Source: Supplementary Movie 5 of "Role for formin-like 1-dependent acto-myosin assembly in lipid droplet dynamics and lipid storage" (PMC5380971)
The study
The authors work mainly in human osteosarcoma U2OS cells and ask whether actin filaments and non-muscle myosin IIa, a motor protein that pulls on actin, have a role in the behaviour of lipid droplets, the organelles in which cells store triacylglycerol.

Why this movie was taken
It tests acute drug inhibition of the myosin motor, alongside experiments that deplete the protein with siRNA. Live U2OS cells were kept in lipoprotein-deficient serum, then given 200 µM oleic acid for 24 h to load them with lipid. Left panel (Control): control medium. Right panel (Blebbistatin): 30 µM blebbistatin, which inhibits myosin II ATPase activity. Treatment was for 50 min before imaging. The only marker is LD540, a fluorescent lipid droplet dye, shown in white; cell outlines and myosin are not labelled. Airyscan microscopy, one image every 2 s; the printed clock runs from 0 to 298 s. Scale bar 10 µm.

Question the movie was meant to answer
Does inhibiting myosin II change how lipid droplets move and associate with one another over about 5 min, compared with control cells?

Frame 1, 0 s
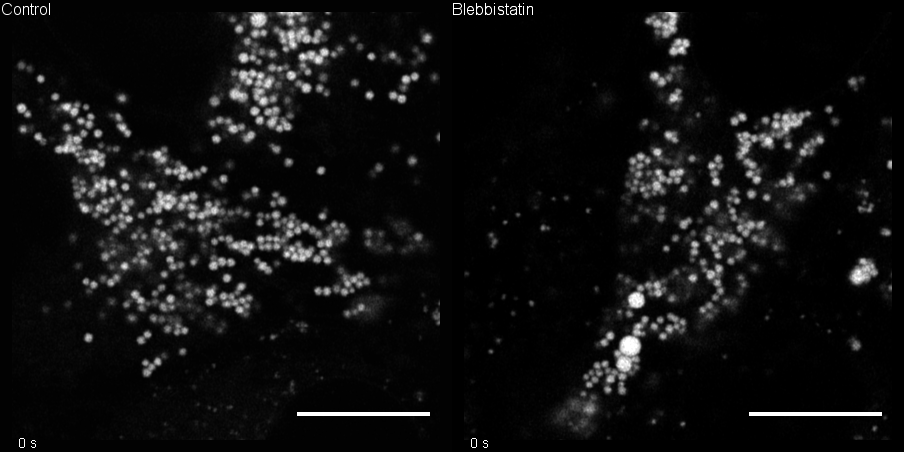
These U2OS cells have spent a day turning oleic acid into triacylglycerol, made in the ER and packed into lipid droplets: neutral-lipid cores under a phospholipid monolayer and coat proteins. LD540 marks that store. In other work, droplets travel on microtubules via kinesin and dynein, meet, tether to one another and exchange or merge lipid. Actin filaments could confine or push them, and non-muscle myosin IIa, which cross-links and pulls on actin using ATP, could supply force for bringing droplets together or pulling them apart. Blebbistatin traps myosin II in a weakly actin-binding state, so the comparison asks whether that force matters.

Both fields are well loaded. The control field holds nearly 400 fairly uniform droplets in focus, roughly 0.65 µm across, many touching in small clusters and in rows; the rows probably follow cytoskeletal or ER structure, which is unlabelled. A droplet-poor band separates its upper group, probably a second cell, from the main droplet field. After 50 min of drug, the treated cell still has clusters and chains, so existing contacts do not obviously require ongoing myosin II activity. It also contains three droplets about 1.2-1.6 µm across, which could reflect earlier fusion, local growth or simply cell-to-cell variation. Without a pre-drug image, and with one field per condition, these starting differences cannot be assigned to blebbistatin; motion and changing contacts are the test.

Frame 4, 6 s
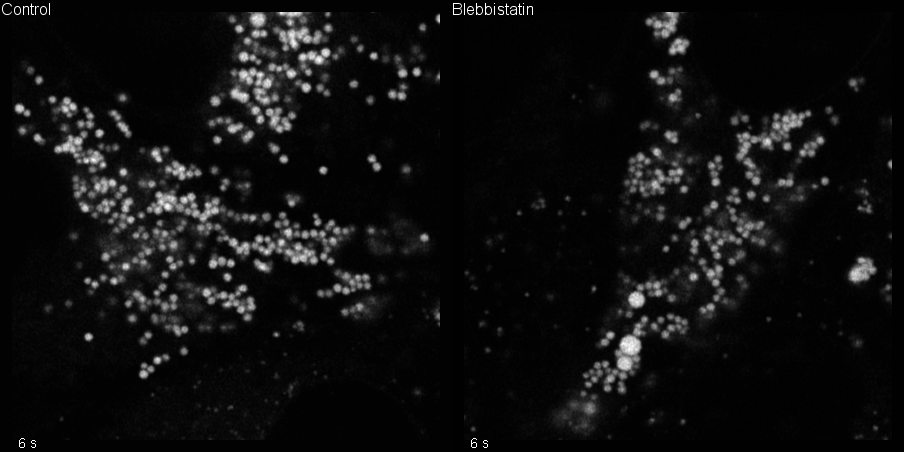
Control droplets are already trading neighbours, while those in the blebbistatin-treated cell mostly keep their arrangement. In the control cell's crowded right-hand network, short parallel rows shift by roughly a droplet width or more, gaps between them close, and a single-file row forms along the upper edge. Other clusters nearby keep nearly the same members and shape, so the movement is local, not a drift of the whole cell. Such quick, uneven shifts could come from motors pulling on microtubules, actomyosin pushing on the surrounding cytoplasm, or both. Droplet sizes show no clear change, so this is association and sliding rather than visible fusion.

In the treated cell, the chains and the large droplets barely move. Small, dim puncta in the neighbouring area do change position, so the drug has not stopped all intracellular motion. Six seconds in one field per condition hints that myosin II helps remodel contacts, but local crowding or cell-to-cell differences could explain it too.

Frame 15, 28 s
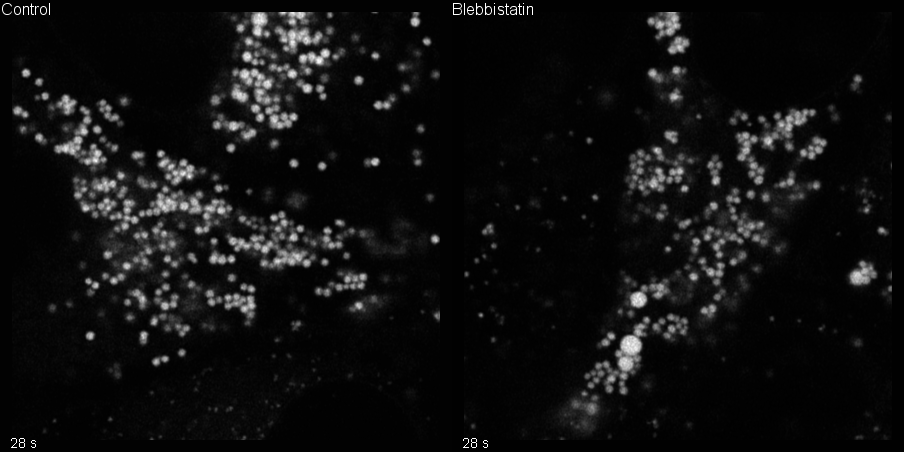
Control droplets keep both making and losing contacts. The single-file row along the upper edge of the right-hand network breaks up over about 10 s, and its droplets and their neighbours then pack into a denser, irregular group. A loose group further left also gathers into a compact clump. Meanwhile the short chain at the lower cell margin comes apart: its outer droplets move roughly two droplet widths away and fade, probably by leaving the focal plane. Such rows are therefore transient, and opposite outcomes within one cell suggest local forces, probably from microtubule motors and actomyosin together, rather than whole-cell contraction.

In the blebbistatin-treated cell, most clusters keep their members while individual droplets jostle by about a droplet width or less. The two touching large droplets neither merge nor separate, so stable contact need not lead to rapid fusion. Puncta in the neighbouring area still relocate. The contrast with the right-hand control network fits a role for myosin II in contact turnover, but the upper control group, probably another cell, is almost as steady as the treated droplets without any drug. Cell-to-cell or regional differences could therefore produce much of it.

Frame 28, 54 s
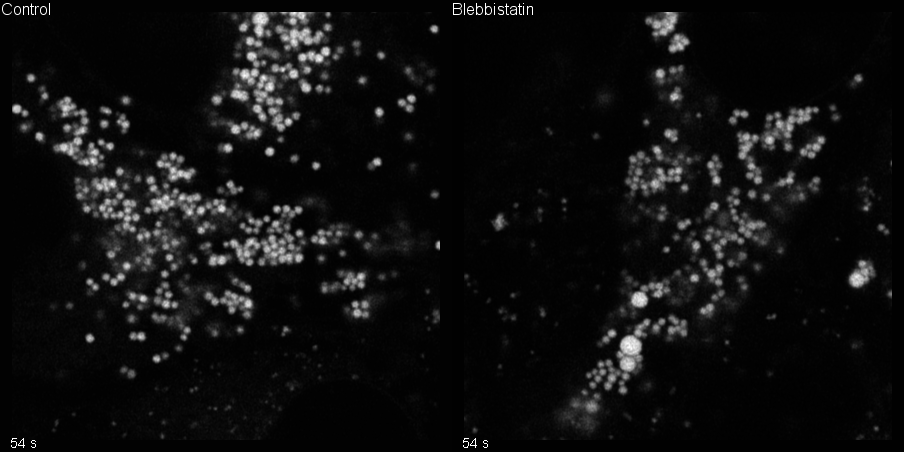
Control droplets cycle between joining and parting within tens of seconds. In the right-hand network, a short arm of droplets on the outer side closes onto the dense group by about 50 s, then separates from it again by 54 s, while the group's lower margin straightens into a row. Contact here is evidently reversible, with no clear droplet enlargement to suggest fusion. Alignment along one edge probably reflects an unlabelled filament or membrane boundary. Nearby, one blurred droplet gives way to a compact foursome, at least partly because droplets enter the focal plane.

In the blebbistatin-treated cell, the main clusters remain recognisable, and the touching large droplets still neither part nor merge. However, a loose handful of small puncta in the neighbouring, equally treated area, together since the start, becomes larger and tighter between about 46 and 54 s. Gathering can therefore occur under the drug, perhaps through microtubule motors or residual myosin activity. That narrows the earlier hint: myosin II may speed turnover among crowded droplets without being strictly required for association.

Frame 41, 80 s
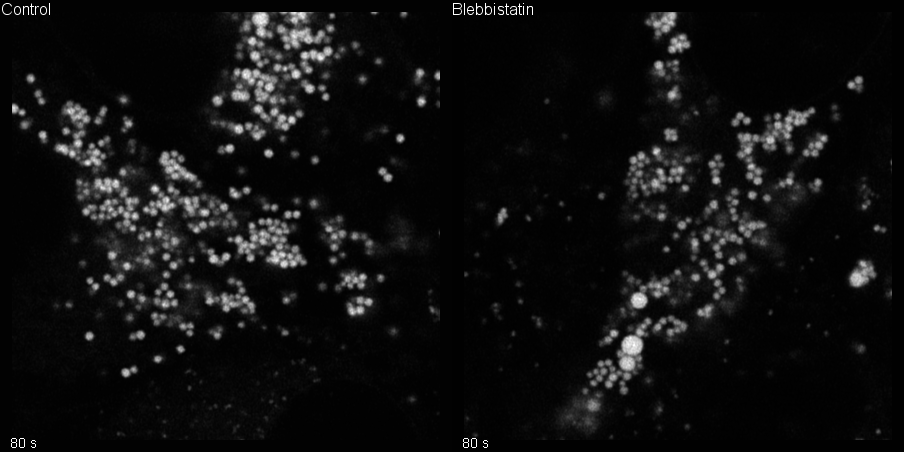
Control droplets keep exchanging contacts, and some clusters shed members. The upper projection of the dense right-hand group breaks away by about 68–72 s as a short string, then splits into pairs, while the group's straight lower edge becomes irregular within 4 s and partly re-forms. The neighbouring outer row folds into an upright clump. By contrast, an isolated pair stays together from 58 s while repeatedly changing orientation, so individual contacts can survive movement, probably through adhesion or a shared attachment. The group is therefore being pulled apart at some contacts but not others, as uneven motor or cytoskeletal forces could do.

In the blebbistatin-treated cell, the main chains largely persist and the touching large droplets remain unfused. The recently gathered small puncta stay together from 54 to 80 s while their clump changes from rounded to elongated, and single puncta around it still relocate. Contacts therefore hold under the drug while droplets move. The contrast still fits slower turnover among crowded droplets when myosin II is inhibited, but does not distinguish direct pulling on droplets from altered cytoplasmic mechanics.

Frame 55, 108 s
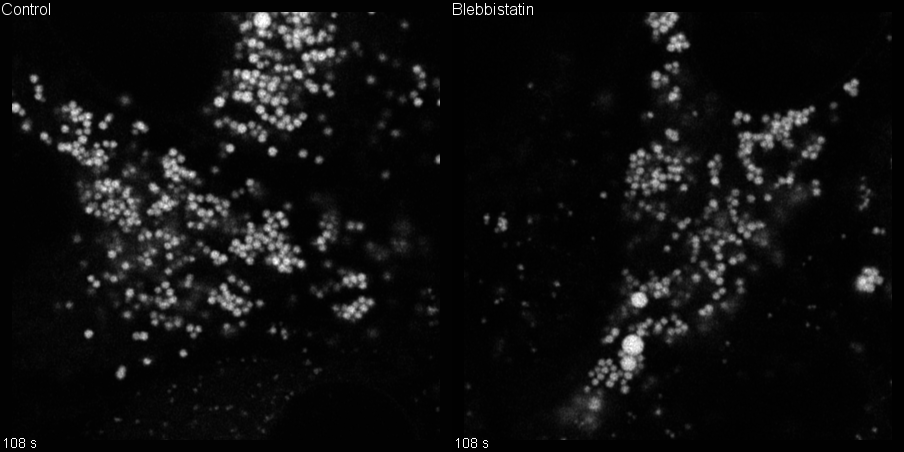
Control droplets keep being brought together and parted. The dense right-hand group draws in its detached upper droplets by about 84 s and extends its lower edge toward the outer row by 90 s, but the outer droplets separate into two small sets by 94 s. The group then pushes out a new projection on its upper side by 104–108 s. The isolated pair that had stayed joined since 58 s comes apart at about 94–98 s and is then lost from the focal plane, so its contact was long-lived but not permanent. The two clusters at the outer margin survive even as the lower one becomes elongated, consistent with tethered droplets sliding past one another.

In the blebbistatin-treated cell, the branching chains persist and the touching large droplets remain unfused. The clump of small puncta nearby breaks up by 84–90 s, shedding a few single puncta and leaving a blurred patch, and a tight clump is back by 102–104 s. Some of this is probably the clump leaving and re-entering focus, so only part of it is true parting. The contrast remains slower reorganisation of crowded droplets, not loss of motility.

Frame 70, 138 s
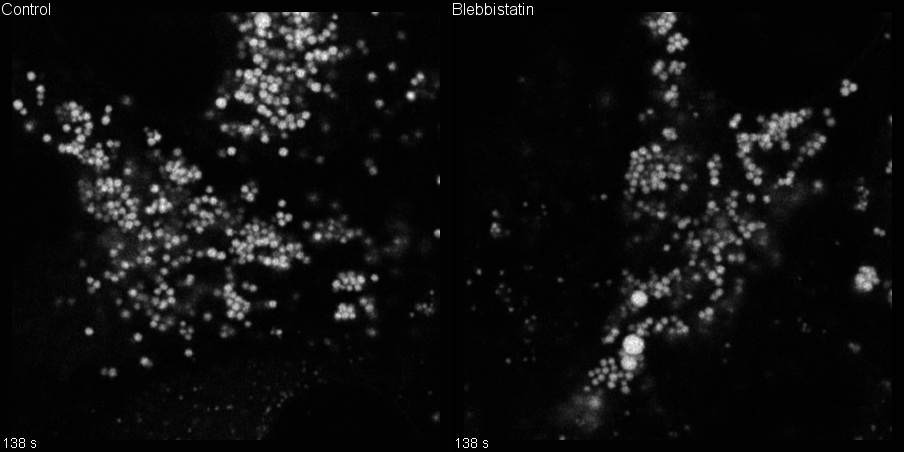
Control droplets keep being rearranged, with groups reshaping as they lose and gain members. The projection on the dense right-hand group spreads into a sideways string by 118 s and is drawn in again by 124 s. By 138 s a few droplets sit apart above a flatter group. The upright outer clump pulls out into a horizontal row, and the lower outer cluster, intact until 134 s, divides by 136 s into a compact set and a dimmer remnant, so even a long-lived cluster can be pulled apart. At 128–130 s a dim file of evenly spaced droplets trails inward from the cluster above it. It breaks in the middle at 132 s, and the inner half fades while the outer half stays attached and shortens. These are separate droplets, probably lined up along an unlabelled filament and slightly out of focus.

In the blebbistatin-treated cell, the branching chains and unfused large droplets persist. A separate peripheral clump becomes rounder without shrinking in area, either by repacking or by turning in depth, and the small puncta stay about as numerous. Local packing and movement therefore continue under the drug, while large-scale reshaping of crowded groups remains rarer, consistent with a myosin II contribution but not proof of one.

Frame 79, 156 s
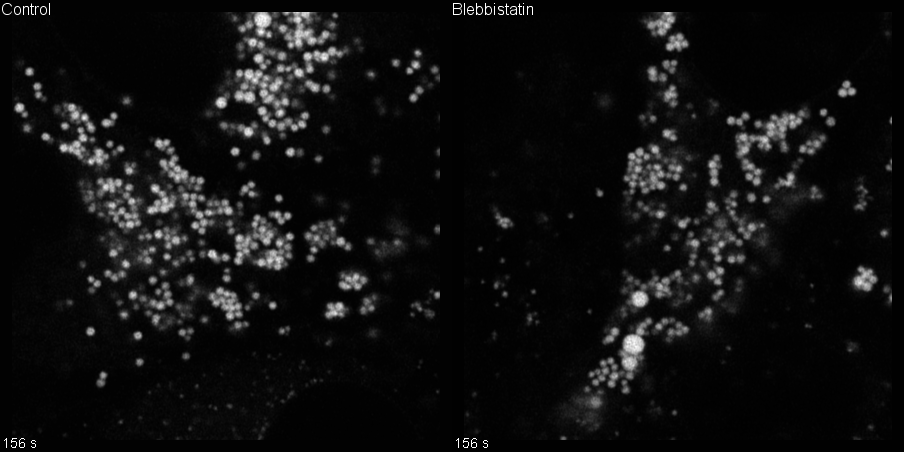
Control droplets are now mostly being gathered: several stretched assemblies become compact, as if local pulling forces had turned inward. The flattened dense group on the right rounds up between about 144 and 156 s, and the outer row contracts into a clump. Droplets bridge these two groups briefly around 152 s, but a clear gap has returned by 156 s, so proximity alone does not secure lasting association. Meanwhile the upper inner cluster lengthens and joins its neighbour in a nearly continuous band, and the column below the dense group becomes a rounder clump. Individual droplets keep their size, which points to repacking rather than fusion. Microtubule motors, actomyosin or adhesion between droplets could each contribute.

In the blebbistatin-treated cell, the branching chains keep their layout with only slight shifts, and the touching large droplets remain unfused. The small puncta still regroup, so transport persists. The contrast therefore remains in collective reshaping, consistent with myosin II activity helping to remodel crowded groups.

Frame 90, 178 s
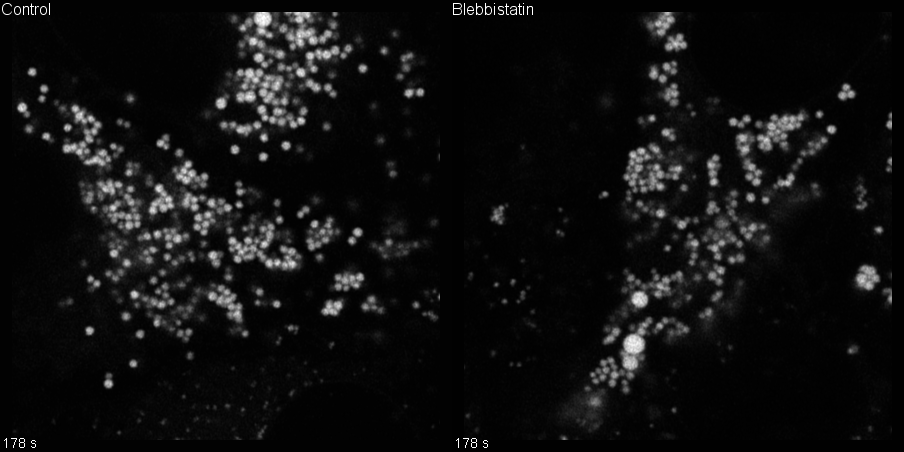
Control droplets reverse much of the gathering seen just before, so compaction was a passing phase rather than a trend. The dense right-hand group, round at 156 s, splits open from below by 164–168 s into an upright row and a separate lower lobe that stay joined across the top. The gap largely closes by 174 s, and by 178 s the group has flattened, with a short row trailing from its outer side. The two parts of the lower outer cluster, separate since 136 s, reconnect through a file of droplets at 164–166 s and are apart again by 170 s. The clump beneath the dense group stretches into a slanted file over the same period. Stretching, rejoining and parting so close together point to local, changing forces acting on droplets that adhere but can slide, with no sign of fusion.

In the blebbistatin-treated cell, the branching chains and touching large droplets keep their layout, while small puncta nearby still shift. Two droplets become distinct in the gap below the outer chain, brightening in place, so they probably rise into focus rather than travel there. Group opening and closing on the control network's scale remains absent, which fits myosin II contributing force or cytoplasmic agitation, though one field per condition cannot establish it.

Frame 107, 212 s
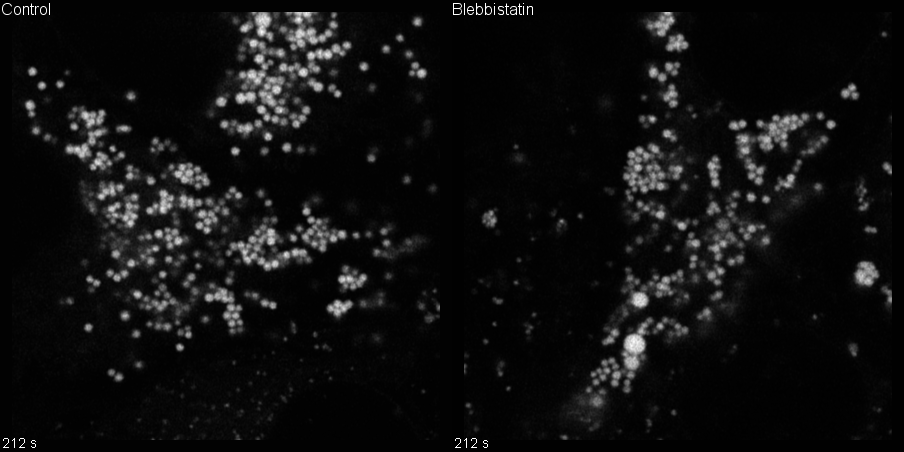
Control droplets are again joining one clump while neighbouring droplets loosen. The outer clump right of the dense group captures a pair lying on its outer side, which closes in by 184 s and is incorporated by about 190 s, and the clump stays compact until 200 s. A small pair above it then comes into contact, forming a short projection by 206-212 s. Between 206 and 212 s a few separate droplets spread into a spaced, dimmer line leading outward toward the blurred peripheral group, probably along an unlabelled microtubule. The dense group's lower row separates by about 196 s, bends, then straightens and reconnects by 212 s, as droplets held together but moved by uneven forces would do. Droplet size shows no clear change.

In the blebbistatin-treated cell, the branching chains, touching large droplets and round peripheral clump keep their arrangement. One clump of small puncta nearby stays together throughout, while others around it shift and remain about as numerous. Transport thus persists, but clumps there exchange few members, consistent with a myosin II contribution to turnover.

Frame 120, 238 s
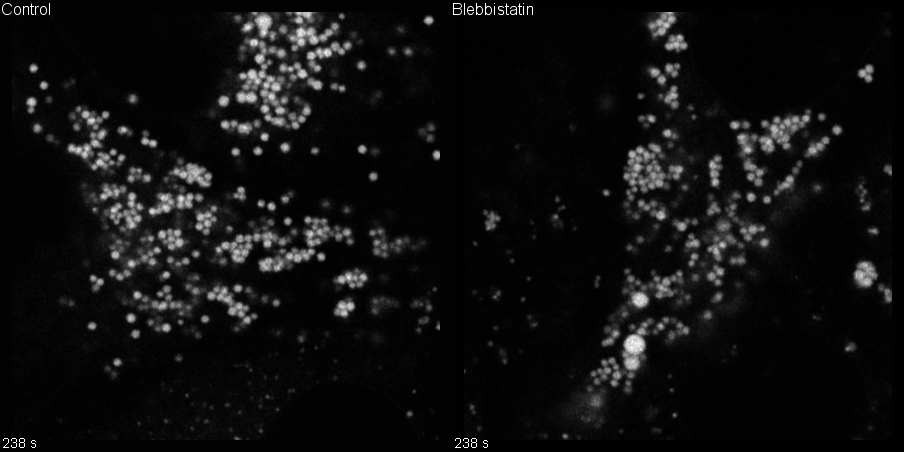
Control droplets divide one large assembly into two bands, which slide and stretch without dispersing. The dense group's lower row, reconnected at 212 s, parts by 216 s and straightens into a two-deep band by 224 s. It stays separate through 238 s, while the upper part spreads sideways toward the outer clump. Droplets within each band probably adhere to one another while uneven pulling or cytoplasmic flow shears the bands apart. The clump below again becomes a slanted file, and the upper outer cluster flattens. Pairs appearing above the dense group from about 230 s may be entering focus. Fusion is still not evident.

In the blebbistatin-treated cell, the branching chains and large droplets hold their layout, but a small clump at the upper margin shifts outward by two to three droplet widths between 224 and 238 s, staying together while rearranging. Full-sized droplets can thus still move as a group under the drug, probably by microtubule motors or local membrane movement. The contrast remains in remodelling of large assemblies, not in transport itself.

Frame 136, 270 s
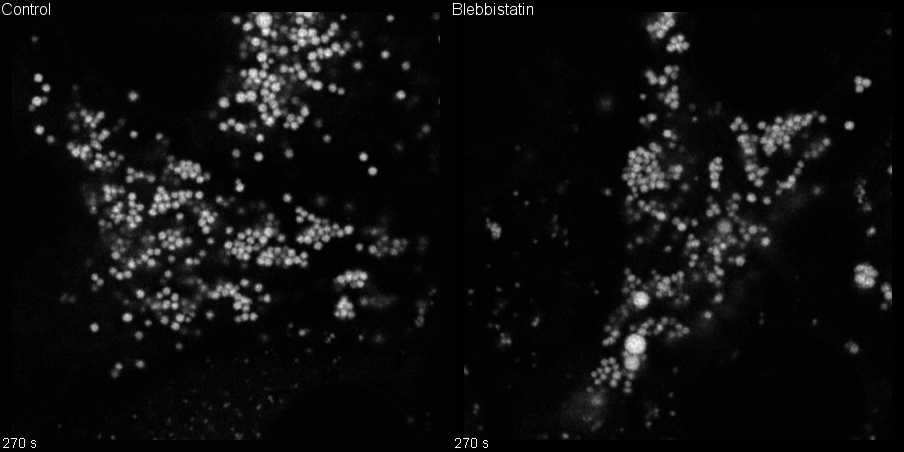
Control droplets rejoin the two bands that had sheared apart, so even separation of a large assembly is reversible. The lower band stays straight and detached at 244 s, bends toward the upper part by 248 s, and is in contact along its inner end by 254-260 s. By 270 s it is shorter and more compact, as expected if adhering droplets slide back over one another. The outer clump meanwhile changes from a rounded mass to one with a short arm reaching up and inward at 270 s, perhaps including droplets that had hovered above it. A fine dotted line above the inner clusters is complete only at 244 s and broken by 246 s, too brief to tell one fast droplet from a passing row. Fusion is still not evident.

In the blebbistatin-treated cell, the main layout and touching large droplets persist. The outer chain of the branched group dims after about 240 s, but its droplets stay in place, so this is probably a small focus change rather than loosening. Small puncta still shift around their persistent clump. The crowded groups show no splitting and rejoining comparable to the control bands.

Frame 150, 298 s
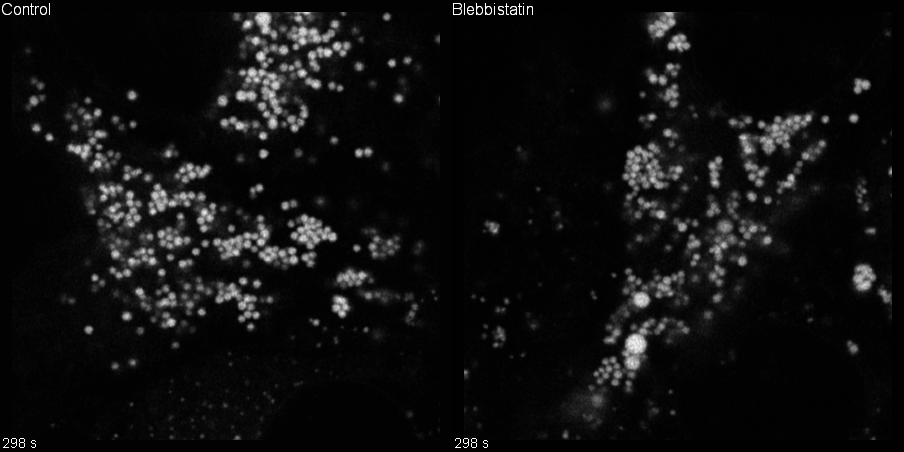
Control droplets end the movie still rearranging, and a new contact forms in isolation. Two droplets above the outer clump, apart at 274 s, touch at 276 s, then rotate about each other from upright to side by side by 294 s without merging, as adhering but unfused droplets would. The outer clump folds in its arm and becomes round and compact by 298 s. Meanwhile the dense group's upper part stretches into a slanted band with a hooked outer end, and the lower band loosens around 280 s and repacks by 288 s.

In the blebbistatin-treated cell, a short row of droplets bridges the top of the branched group at about 274–284 s and opens again by 290 s. Contacts can thus still form and break under the drug, although the overall layout and the touching large droplets persist.

Over 5 min, tracked treated droplets both part and join about four times less often than those in the whole control field, so myosin II activity may promote turnover without being required for contact or transport. However, the upper control group, probably another cell, changes contacts as rarely as the treated droplets. One field per condition cannot separate direct pulling from altered cytoplasmic mechanics or cell-to-cell variation.

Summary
U2OS cells store oleic acid as triacylglycerol in lipid droplets. Motors, cytoskeleton, cytoplasmic mechanics and surface adhesion together determine where droplets sit and which ones touch. In the main control cell, droplets repeatedly joined and parted. The right-hand network packed into a dense group by 54 s and flattened by 138 s. It rounded by 156 s and opened from below by 164–168 s. Its lower band detached again by 216 s and rejoined by 254–260 s. A lower outer cluster divided at 136 s, briefly reconnected at 164–166 s and parted again. The upper control group, probably a second cell, changed little.

In the blebbistatin-treated cell, the branching chains and touching large droplets kept their broad layout. Motion continued: small puncta gathered by 54 s, a marginal trio moved about 1.5 µm at 224–238 s, and a bridge across the branched group formed at 274–284 s and reopened by 290 s. No clear fusion was seen in either panel, so the changes are mainly in association.

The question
Partly. Treated droplets moved less over 30 s (median about 0.10 µm, against 0.18 µm in the control field). Counting tracked neighbours, contacts parted about 0.06 times per contact-minute against 0.29 in control, and nearby droplets joined about 0.02 against 0.09 times per minute. Both directions were about fourfold rarer, so the movie shows slower turnover, not a selective loss of separation. Transport and association were not abolished.

The difference cannot be assigned to the drug from this movie alone. The upper control group parted at about 0.06 per contact-minute, as rarely as the treated droplets, while the right-hand control network reached about 0.7. Control regions therefore span the whole contrast. There is one field per condition, unequal crowding, no pre-drug view and movement out of the plane. Blebbistatin also degrades and becomes phototoxic under light below 500 nm (PMC4886532), so the imaging wavelength matters. Tracking many cells, with washout or inactive blebbistatin, is needed, alongside the siRNA test.

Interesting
First, control turnover differed about tenfold between regions: the right-hand network was repeatedly reshaped while the upper group kept its outline. Local cytoskeleton, crowding or a separate cell could explain it. Confidence is high in the difference, low in its cause. Imaging droplets with actin, myosin IIa, microtubules and cell outlines, then mapping turnover, could distinguish these.

Second, touching droplets resisted fusion: the large treated pair persisted for 298 s, and a control pair rotated in contact at 276–294 s. Coat proteins or tethers may keep the monolayers apart. Confidence is high that no fusion is visible, low on mechanism. Perturbing perilipins or CIDE proteins while measuring lipid exchange would test this.

Third, two treated clumps became rounder, at the periphery by about 124–138 s and on the left by about 108–212 s. Area at the periphery and droplet spacing on the left did not clearly fall, and the left cluster brightened, so turning in depth or entry into focus may explain this as well as continued adhesion. Confidence is moderate in the rounding, low in any tightening. Three-dimensional tracking before, during and after drug would decide.

